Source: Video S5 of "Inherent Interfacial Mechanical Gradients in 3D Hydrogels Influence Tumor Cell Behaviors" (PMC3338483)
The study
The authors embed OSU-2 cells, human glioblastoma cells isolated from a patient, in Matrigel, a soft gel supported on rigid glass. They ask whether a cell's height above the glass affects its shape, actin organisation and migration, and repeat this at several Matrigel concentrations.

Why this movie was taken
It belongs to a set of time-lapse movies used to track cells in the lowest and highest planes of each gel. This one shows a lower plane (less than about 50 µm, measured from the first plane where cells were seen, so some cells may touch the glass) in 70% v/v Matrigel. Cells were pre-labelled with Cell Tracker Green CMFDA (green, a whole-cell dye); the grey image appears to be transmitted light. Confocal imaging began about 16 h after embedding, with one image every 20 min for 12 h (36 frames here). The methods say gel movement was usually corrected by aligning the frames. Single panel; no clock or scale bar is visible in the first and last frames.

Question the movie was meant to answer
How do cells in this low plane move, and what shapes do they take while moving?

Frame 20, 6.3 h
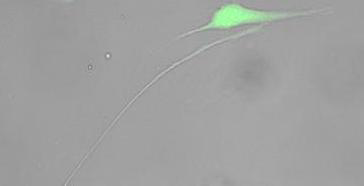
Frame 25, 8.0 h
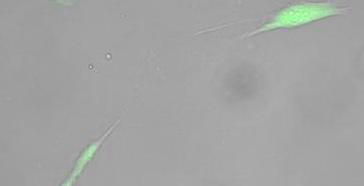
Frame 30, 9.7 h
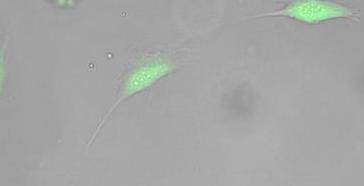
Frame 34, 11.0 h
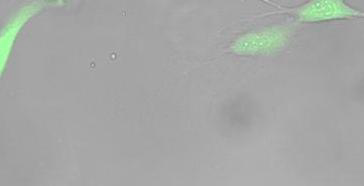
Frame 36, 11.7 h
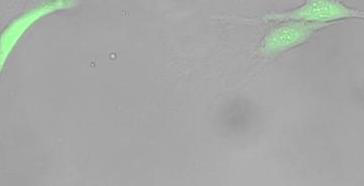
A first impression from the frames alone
The cell body travels the line of a process it had already withdrawn. Seen: the third cell holds a long curved process beside its neighbour, collapses it at 6.7-8.0 h, then sends its body along nearly the same curve from 8.7 to about 10.3 h, drifting slightly to one side later. The process was mostly gone before the body set out, so this is not simple towing along a standing process. Inference: the process may have left a softened, aligned or adhesive track, a residual thread may have stayed in place unseen, or both may follow an existing cue. It is a single event.

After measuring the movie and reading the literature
Cell roughly, not exactly, retraces its withdrawn arm
In one event, a brain-tumour cell pulled in a long arm and then moved off along roughly the same bend, but it strayed from the old line on both sides by about half its own width, so this single event gives no good evidence that the arm left a track to follow.

The claim needs many withdrawal events compared with chance, images of matrix and membrane, and a cut process. None is available. This is one event in one cell, with no repeat in five other movies opened.

Three glioblastoma cells pass through this small field near the glass. The third holds a thin arm more than 200 px long, with its body out of view below. The arm is steady: its line in frames 16-22 repeats within about 3 px after drift correction. Between frames 22 and 26 it collapses, visible as a lump of dye running back toward the base. A wide body then enters from the same place and moves up and to the right. That part of the first reader's account is right.

That the body travels the old line is weaker than it looks in stills. The body begins on the line, as expected if it starts from the base of its own arm. It strays up to 10 px to one side (front 12 px), returns at frame 32 and is 7 px to the other side at frame 33. The body is 20-25 px wide then and the arm a few px, so this is a shared corridor, not a shared track. A straight course predicts frames 26-30 at least as well, and frames 29-30 clearly better; but the arm's curve predicts frames 31-33 far better, because the cell turns right. Persistent walks stay as close in about 5-9% of trials for turning like this cell's, and under 2.5% for stronger turning. That counts against my reading, though the test is post hoc.

Nor was the arm entirely gone. Its basal 60-75 px stayed occupied and a short thread stood ahead at frame 25. The middle was empty about one hour and the far end about three. No thread appears on the far stretch, where the same measure finds the standing arm easily; very thin fibres could escape this compressed video.

The neighbour's earlier tail lay about equally close at frames 28-29, though not later, and the cell finishes touching that neighbour. Elsewhere, one arm in the 55% gel re-grows left and upward by turns after withdrawal, and in the 40% gel a cell climbs a standing arm and later lies lower again.

The passages of the paper I read describe long processes and speeds only. Guidance by own footprints or by protrusion residue is known. I favour ordinary persistent movement with unchanged polarity (55%), then a shared cue such as the neighbour (30%). A track left by the arm is untested; I put it at 8%.

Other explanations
1. Shared cue, such as the neighbour's trail, gel structure or attraction to the neighbour (about 30%). For: process and body both end near the neighbour; at frames 28-29 the body is 5.5 and 10.7 px from the neighbour's frame-14 tail line, about as near as to its own process (4.9, 9.2), and at frames 29-30 it is 3.6 and 8.7 px from the neighbour's body track. Against: in frames 31-34 the frame-14 tail line is 23-39 px away. Cue in the gel beforehand: the frames 1-6 average gives core 0.21 against control maximum 0.18, nominally positive, but another cell lies over part of this stretch, so the test is unusable.
2. Own track left by the process: softened, aligned or sticky matrix, or an unseen thread (about 8%). For: same rough curve, the late turn, p about 0.05-0.09, short thread at frame 25. Against: front 6-12 px off a line only a few px wide, crossed at an angle; no residue on the far stretch. Compressed single-plane video could hide very thin fibres.
3. A different cell enters at the same place (about 5%). For: the owner's body is never seen with the long process. Against: bulge and incoming body appear continuous at frames 24-26, at 20 min intervals.
4. Drift or alignment artefact (about 2%): a speck in focus moves only about 5 px in frames 20-36. A defocused blob at another depth moves differently, so depth-dependent shear of a few px cannot be ruled out and limits any claim finer than a body width.

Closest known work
Nearest, PMC8257581 (opened, keyword passages): MDCK cells on 1D and 2D patterns leave long-lived fibronectin and laminin footprints that bias polarity toward previously visited areas. Same: a cell guided by its own earlier occupancy. Differs: footprint of whole moving cells, 2D, many cells, tested with conditioned substrates.
PMC9091308 (opened, keyword passages): breast cancer cells leave hyaluronan and vesicle-rich trails from protrusions that follower cells use. Same: tumour cells, protrusion residue, following. Differs: between cells, not a cell's own withdrawn leading process.
PMC11081009 (abstract only): retraction fibres are left by trailing edges or retracted protrusions; relevant to an unseen thread.
PMC10937189 (abstract only): glioma migration and cell contact; background.
What is left as new: only the possibility that a withdrawn leading process, rather than a whole body, leaves such a memory near a gel-glass interface; that is untested here.

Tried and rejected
Drift as the cause (speck tracking): rejected at the scale of several pixels, not below it. Residual thread by straightened strips and averaged frames: a short one at frame 25, none on the far stretch, positive control passes; later averages (frames 32-36 core 0.49 against 0.53; frames 35-36 0.48 against 0.47) are contaminated by the cell. Cue present beforehand (frames 1-6): nominally positive but overlain by another cell, so unusable. First tracking of the second, dark speck failed and was dropped. Frame 34 offset (15-16 px) was not used because the body passes the end of the traced line. The null model is post hoc and uses this cell's own step lengths; no independent turn distribution was measured.

